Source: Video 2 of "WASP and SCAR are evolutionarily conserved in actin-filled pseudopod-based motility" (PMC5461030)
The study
The authors ask whether two activators of branched actin assembly, WASP and SCAR/WAVE, are linked to fast, low-adhesion crawling with actin-filled pseudopods. They compare genomes across eukaryotes, and test human HL-60 cells differentiated into neutrophils and a chytrid fungus.

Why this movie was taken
It is part of the test of WASP in neutrophil migration. Differentiated HL-60 cells, either control (the control shRNA vector targets GFP) or WASP knockdown (shRNA against WASP), are filmed in brightfield between glass surfaces in a 5-µm-tall chamber, not precoated with any specific adhesion molecule, in a gradient of the chemoattractant fMLP. There is no fluorescent marker. Coloured dots and numbers in some frames mark individually tracked cells; the colours do not report a protein. Control and knockdown cells probably appear in successive sections, but which section is which, and the gradient direction in the frame, are not certain from the stills. The paper states that cells were imaged for 20 min; frame interval and scale are not given.

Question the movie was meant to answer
How do the shape, protrusions and movement of control and WASP-depleted cells compare in a chemoattractant gradient?

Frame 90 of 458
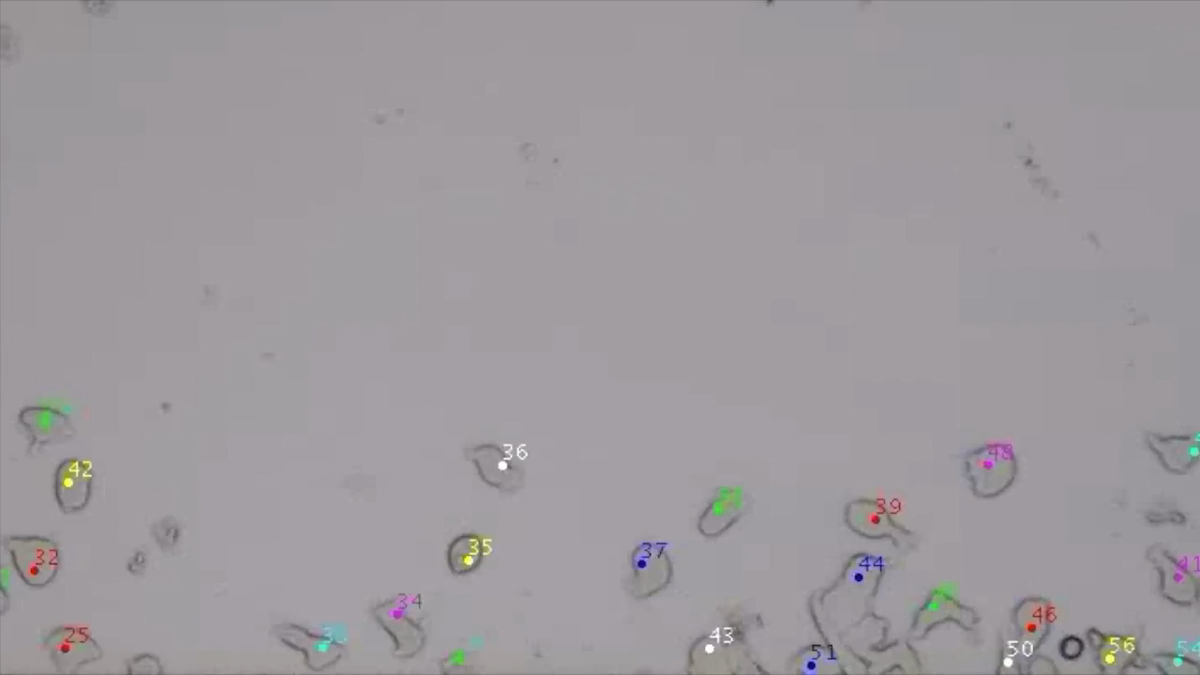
These are HL-60 cells differentiated into neutrophil-like cells, built to crawl quickly without gripping a surface strongly; the section title names them as the control population, with WASP and SCAR/WAVE both present. In neutrophils generally, fMLP binds a G-protein-coupled receptor, and signalling through Rac and Cdc42 recruits SCAR/WAVE and WASP. Both switch on the Arp2/3 complex, whose branched actin pushes out a pseudopod, while RhoA and myosin II contract the rear. The 5-µm gap flattens the cells between two uncoated glass faces, so they can probably gain traction by pressing on both, without strong specific adhesion. The experiment asks whether losing WASP, with SCAR/WAVE still present, impairs pseudopod formation and directed crawling.

At this moment the population is mixed in shape. Several cells look polarised: cell 39 has a broad, rounded body drawn into a narrow tail, and cell 34 is bent and elongated, as expected when protrusion and contraction occupy opposite ends. Others, such as 35 and 42, are compact ovals without an obvious pseudopod, so they may be unpolarised or between protrusions. Most cells lie in one band bordering nearly empty space, which could reflect where they were loaded or migration already under way. A single frame cannot show speed, direction or front versus rear with certainty.

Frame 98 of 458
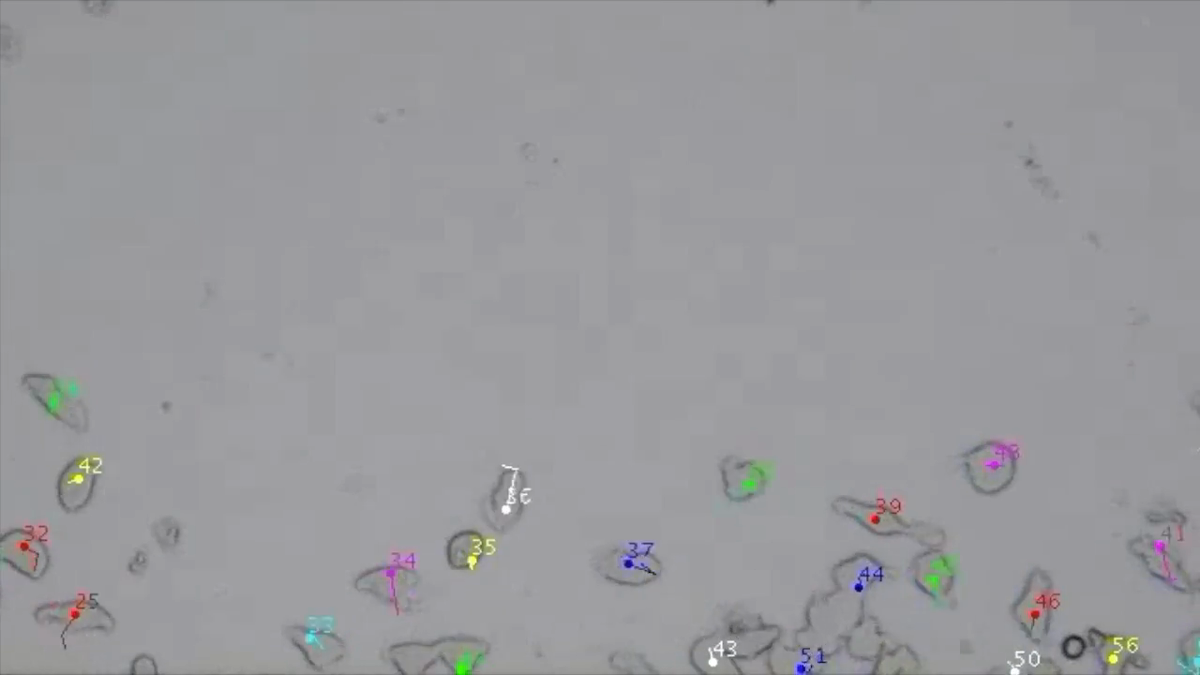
Several control cells are now repolarising and crawling, so their actin-driven fronts are being rebuilt within this short interval. Cell 36 shows this best: it bends, extends a thin, pale margin at one end, then straightens and moves that way, ending close to cell 35. Cell 37 instead keeps one front: a pale margin on the side facing 35 is drawn out and the whole cell lengthens and shifts behind it. Arp2/3-built branched actin probably pushes these fronts while myosin II retracts the old ends, though neither is labelled.

Cell 39's narrow end has spread into a faint lobe while its broad body thinned, so what I called a tail may be its front, or may have become one.

Cells 35, 42 and 48 stay compact and barely travel, consistent with weak polarity. Cells 34 and 41 head toward the empty area, but 36 heads away from it, so even with WASP present this interval shows active motility without one shared direction.

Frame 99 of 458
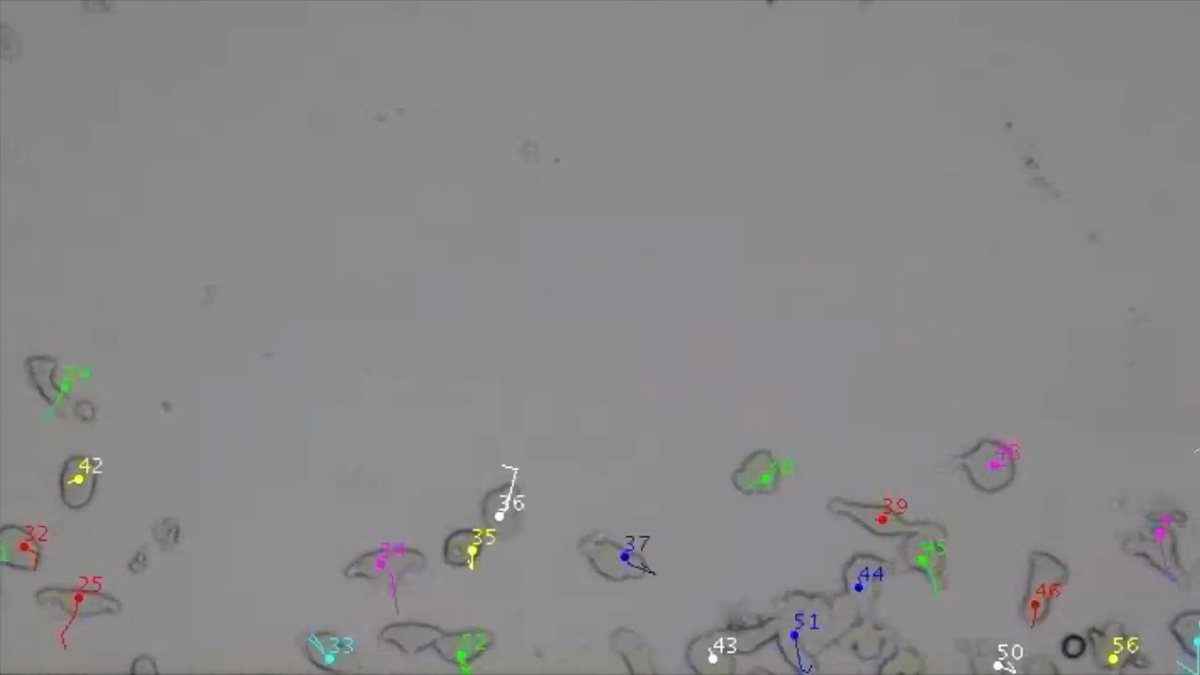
The cells keep remodelling their cortex while advancing only a little, with several fronts changing shape within one frame step. Cell 37 keeps its front on the side where it already was, and this now swells into a rounded lobe and tilts toward the empty area as the body swings behind it; sustained branched-actin assembly at one site would explain this. Cell 34 spreads into a wide crescent and moves toward the empty area, with its long axis lying across its path. I earlier took its elongation to reflect protrusion and contraction at opposite ends; it now looks more like a broad front.

Cell 45 moves up against the lobe of cell 39 until their outlines merge, while 39's far tip barely shifts, so contact may be confining that lobe. Cell 48 extends a small pointed process without moving its body, showing that a protrusion need not produce travel. Cell 42 remains compact and nearly stationary. This variation among neighbours is therefore normal for control cells.

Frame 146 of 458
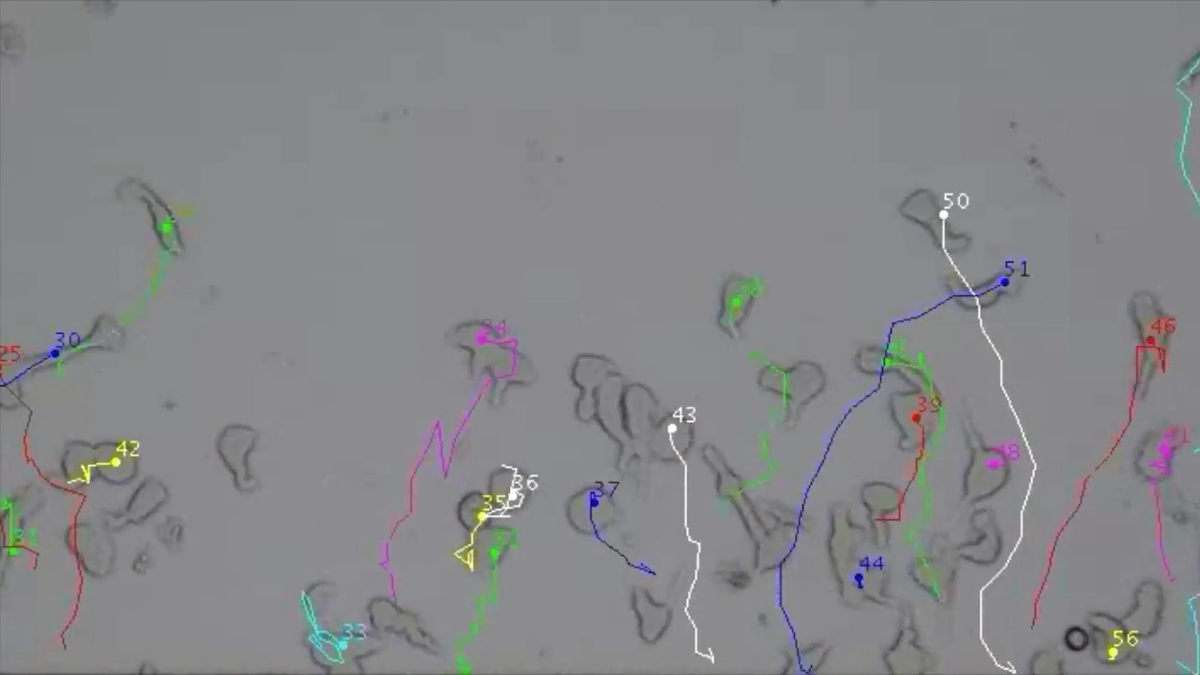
Much of the control population now crawls persistently into the empty area, so the shared direction missing from my earlier note has emerged: the far half of the view held about 1% of the cell area at the start and now holds about 12%. Cells 50, 51, 43 and 46 travel several body lengths along fairly straight paths, implying that each holds its front in one place rather than repeatedly rebuilding it. Chemotaxis toward fMLP would explain this, with receptor signalling biasing Arp2/3-driven actin assembly; dispersal from a crowded band could also contribute.

Many travelling cells have a broad leading lobe and narrow rear, and some near 43 trail long, thin tails, perhaps where myosin-driven retraction lags behind the front. Polarity remains adjustable: 51 turns sideways late on, and 37 elongates and advances, then rounds up and stalls once neighbours crowd and pass it. Cell 34's zigzag partly reflects its marker switching cells, so it need not be a reversal.

Cells 35, 36 and 48 make little net progress, although 48 keeps a pointed process. Marker 44 stays still while different outlines pass under it, so that cell cannot be judged.

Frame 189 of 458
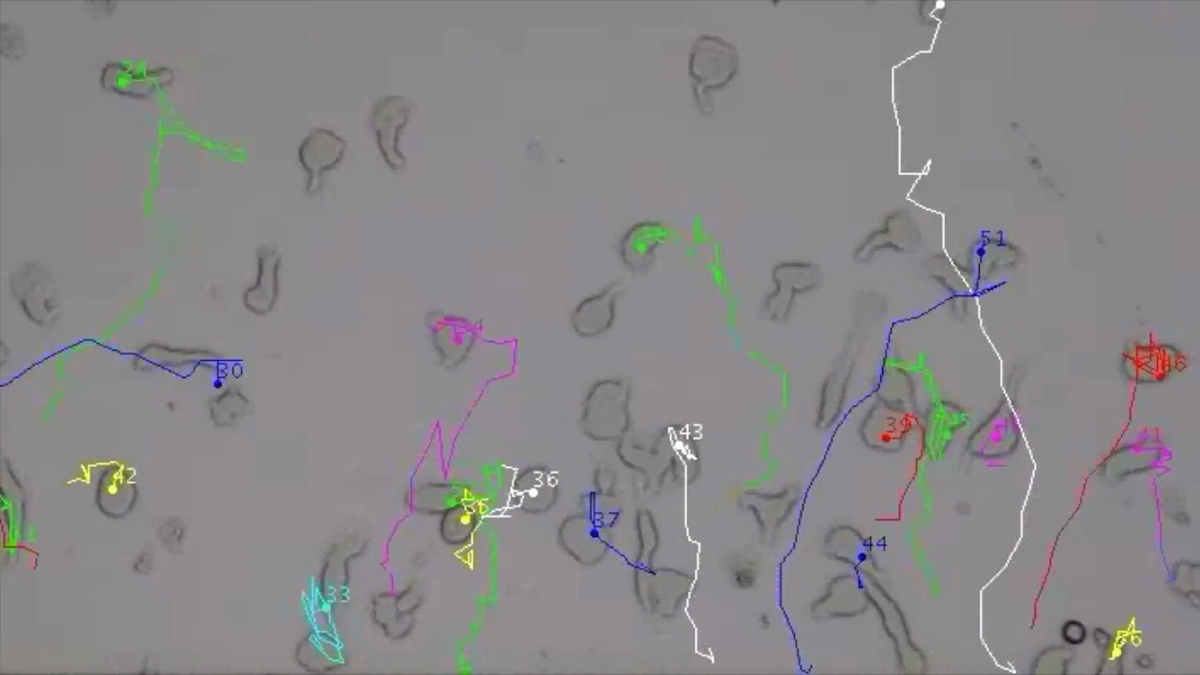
The migrating stream is sorting into cells that sustain polarity and cells that lose it. Cell 50 keeps its front active, wavers briefly, then crawls out of view. Unnumbered cells also enter the open area, several with a broad leading lobe and narrow tail, consistent with actin assembly at one end and myosin-driven contraction at the other. Cell 24 advances, turns sideways, then apparently doubles back, so its front can be re-aimed.

My earlier inference of stable fronts in 51, 43 and 46 was too strong: their net progress largely stops, and 46 compacts. Cell 39 shortens into a rounded oval beside 45 and also stalls. Front signalling may have collapsed, or crowding or local sticking to the glass may hold these cells. Long, thin tails near 30 and 44 suggest slow rear release.

Continued arrivals strengthen the case for directed migration, though dispersal remains possible. Having WASP thus does not guarantee a lasting front, since these are control cells.

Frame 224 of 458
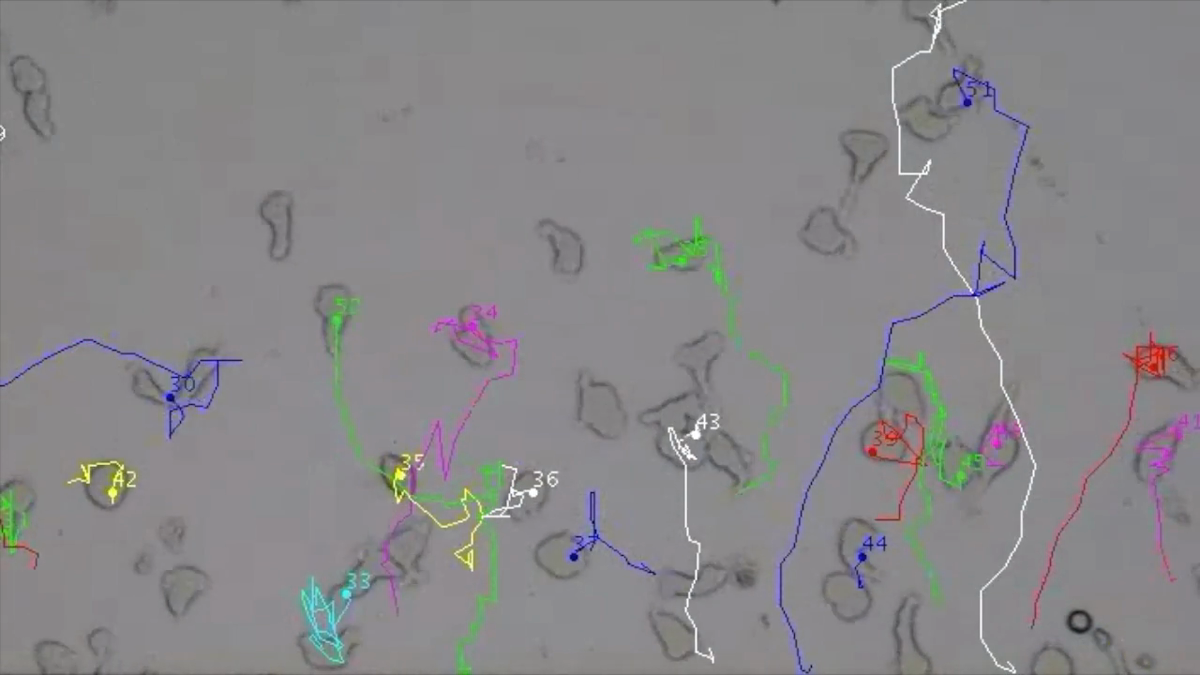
Stalling is reversible for some of these cells. Cell 51, which I had read as losing its stable front, only wavers at first, then crawls several body lengths farther into the open area and slows again, so it had paused. Cell 24 likewise crawls out of view, and cell 52 leaves the cluster around 35 and 36, turns and heads the same way. Rebuilding an actin-rich front aimed by fMLP receptor signalling would explain these restarts.

Left of 51's path, two cells meet, travel pressed together, then pull apart, leaving a thin strand between them. The leader's broad, fan-like front suggests continued protrusion while its rear, probably stuck to its neighbour, is drawn into a tether. Such contact could hold cells back even on uncoated glass.

Cell 35 shifts about a body length and stops, whereas 36, 37, 42, 44 and 46 barely move. Control cells can therefore lose a front and rebuild it, a useful reference for the knockdown.

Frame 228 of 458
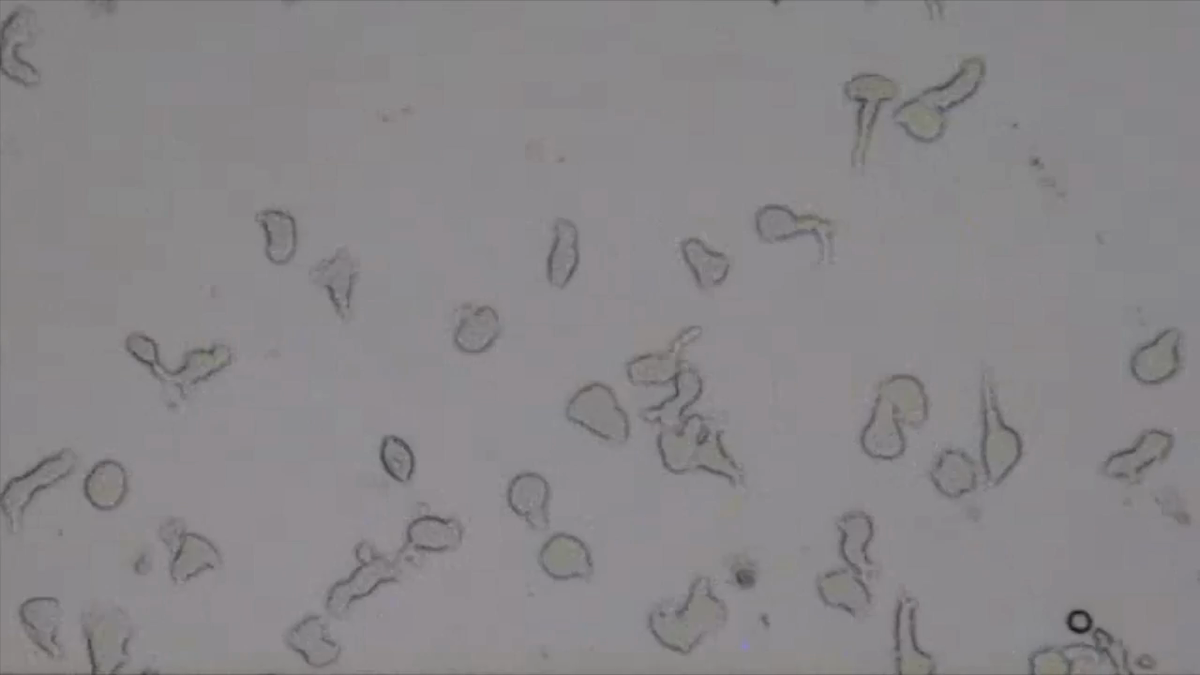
The tethered pair left of 51's path now separates completely, so their contact delayed but did not stop migration. The leader moves farther into the open area behind a broad, fan-like front and briefly touches the rounded cell beside 51. It keeps a long, forked tail, so the strand was probably largely its own rear, slow to release. Actin assembly apparently keeps driving the front while myosin-dependent retraction lags. The former follower turns sideways and travels with a narrow tail behind it, re-aiming its front once free.

Cell 52 advances slightly with a ragged front and pointed rear, and an unnumbered cell above 43 crawls sideways, its stalk drawn out behind. By contrast, 34 loses its elongated outline and rounds up, as if its polarity has collapsed; 35, 37, 42 and 45 stay compact and barely move. Direction and polarity thus remain individual decisions even if fMLP biases the group. The tracks have been removed, but these are the same control cells.

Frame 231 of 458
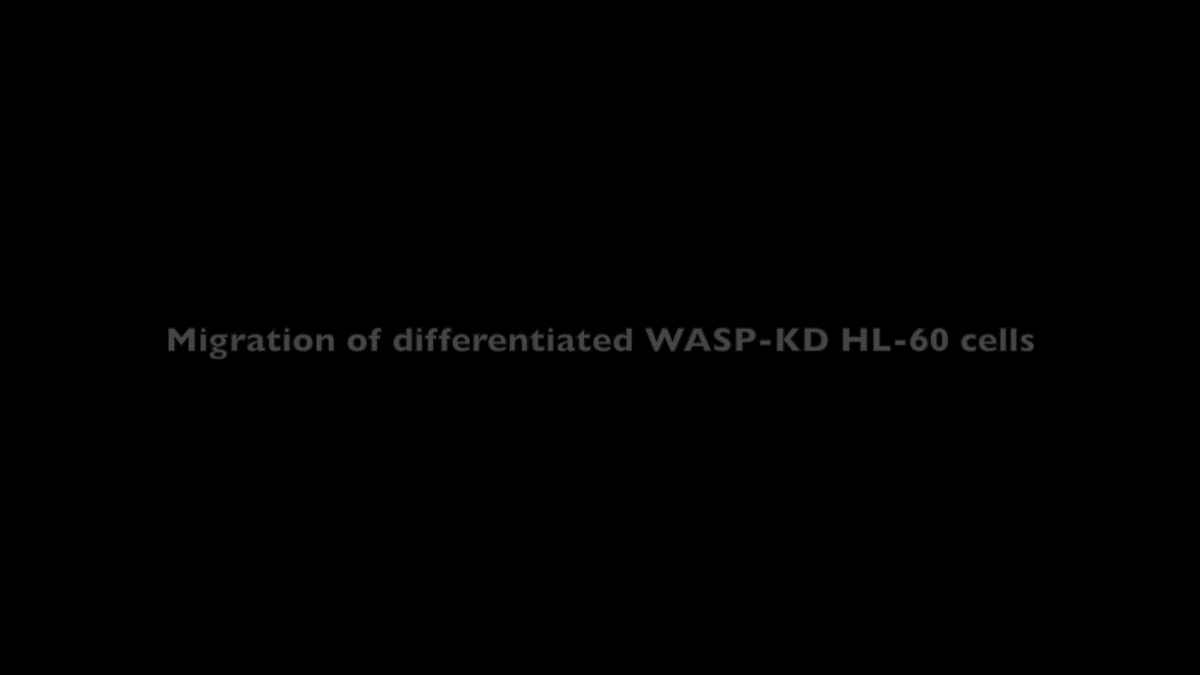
No cells are visible now; the title announces WASP-knockdown cells next, so the control section, with WASP and SCAR/WAVE both present, is complete.

The stalling, rounding, reversals and slow-releasing tails seen so far therefore belong to the normal range of these differentiated cells and cannot by themselves be blamed on WASP loss. The control baseline is mixed: many cells hold broad fronts and crawl several body lengths into the open area, while others stay compact. Among cells that stood apart well enough to follow, about 44% of ten-step stretches covered more than one body length, and nearly all of those led toward the open area.

If WASP helps activate Arp2/3 at the front, depleted cells should make fewer or weaker pseudopods and travel less. If SCAR/WAVE, or WASP left after knockdown, suffices, they should resemble the controls. The useful comparison is the proportion of polarised, persistently travelling cells, not any single sluggish cell.

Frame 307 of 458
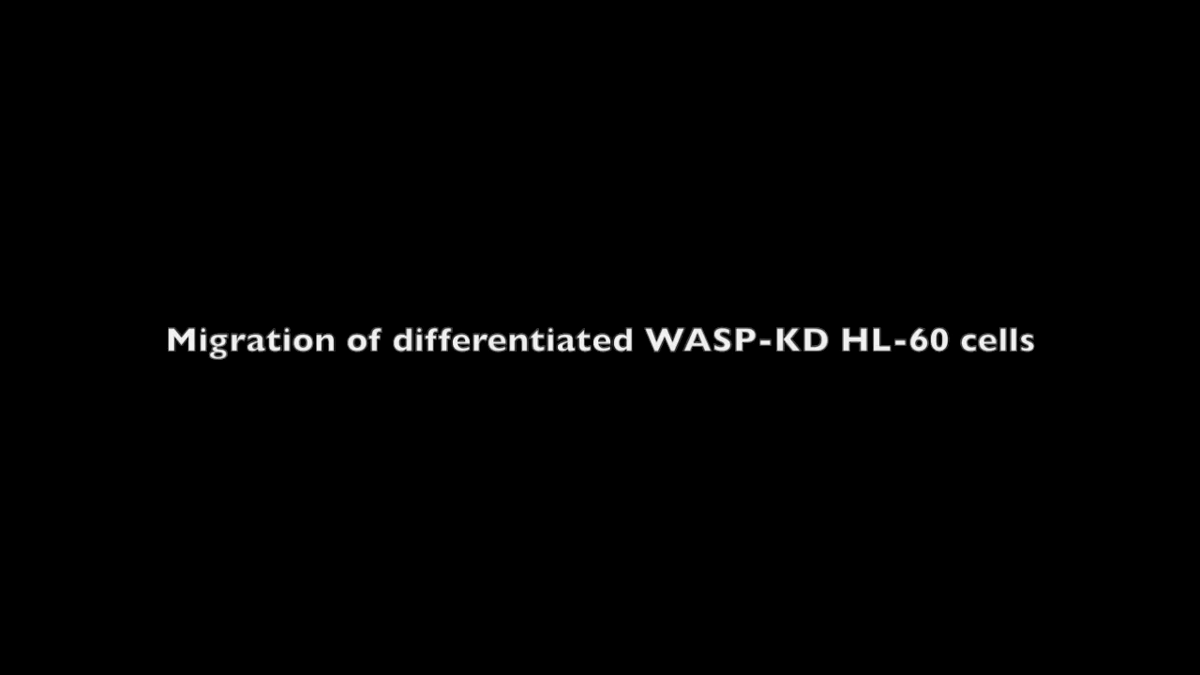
No cells appear in this interval; the title card for the WASP-knockdown section simply stays up, so it adds nothing about migration and no biological time can be read from it. The title does confirm that the coming cells are the knockdown and were differentiated too, so a difference from the earlier control population should not reflect a lack of differentiation treatment, although how well each culture responded is not shown.

Knockdown lowers WASP rather than deleting its gene, and the remaining amount may vary from cell to cell. A few vigorous crawlers would therefore not show that WASP is dispensable, just as a few rounded cells would not show that it is required. Because SCAR/WAVE should still be able to activate Arp2/3, the telling observation will be whether cells fail to form pseudopods at all, or form them but cannot sustain or aim them.

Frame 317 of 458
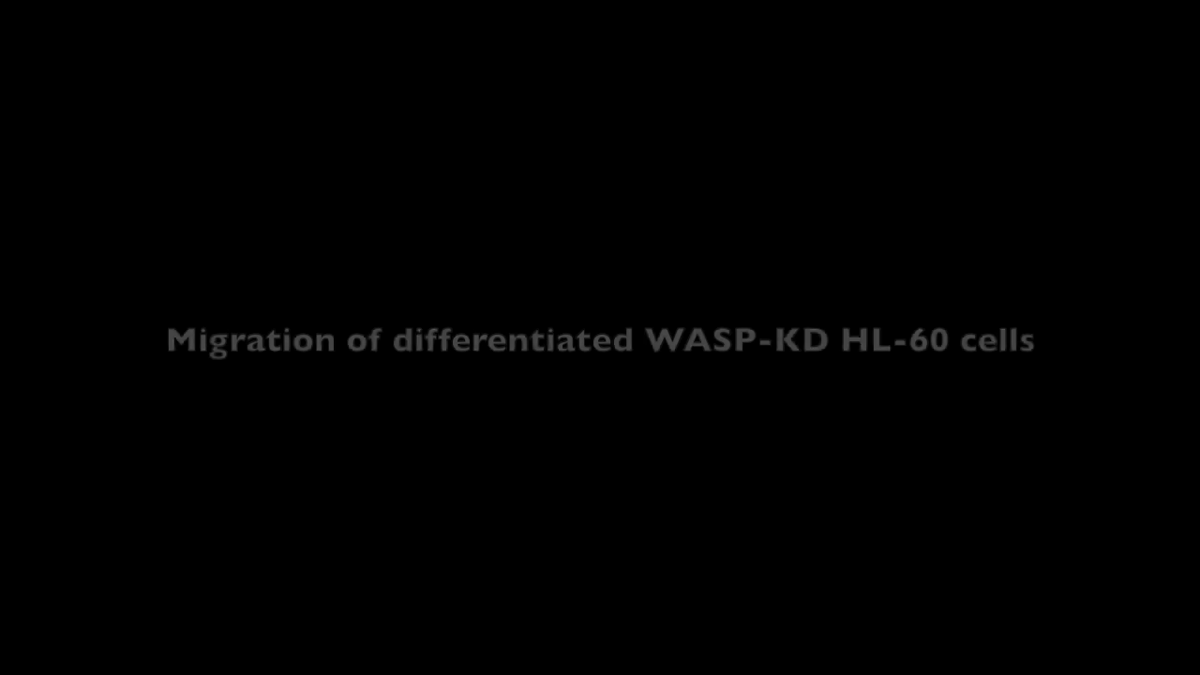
The WASP-knockdown cells are still out of view: only their section title fades, so no migration, shape change or biological time can be read from this interval, and the control baseline stands.

One caution applies before they appear. Crowding and cell-to-cell tethers seemed to hold back some of the control cells, so knockdown cells are best judged where they have open space around them. A free cell that stays round would point to weak front assembly, though poor differentiation or a weak fMLP response could look the same. A cell that keeps extending pseudopods without advancing would instead suggest trouble sustaining protrusion, gaining traction or retracting its rear.

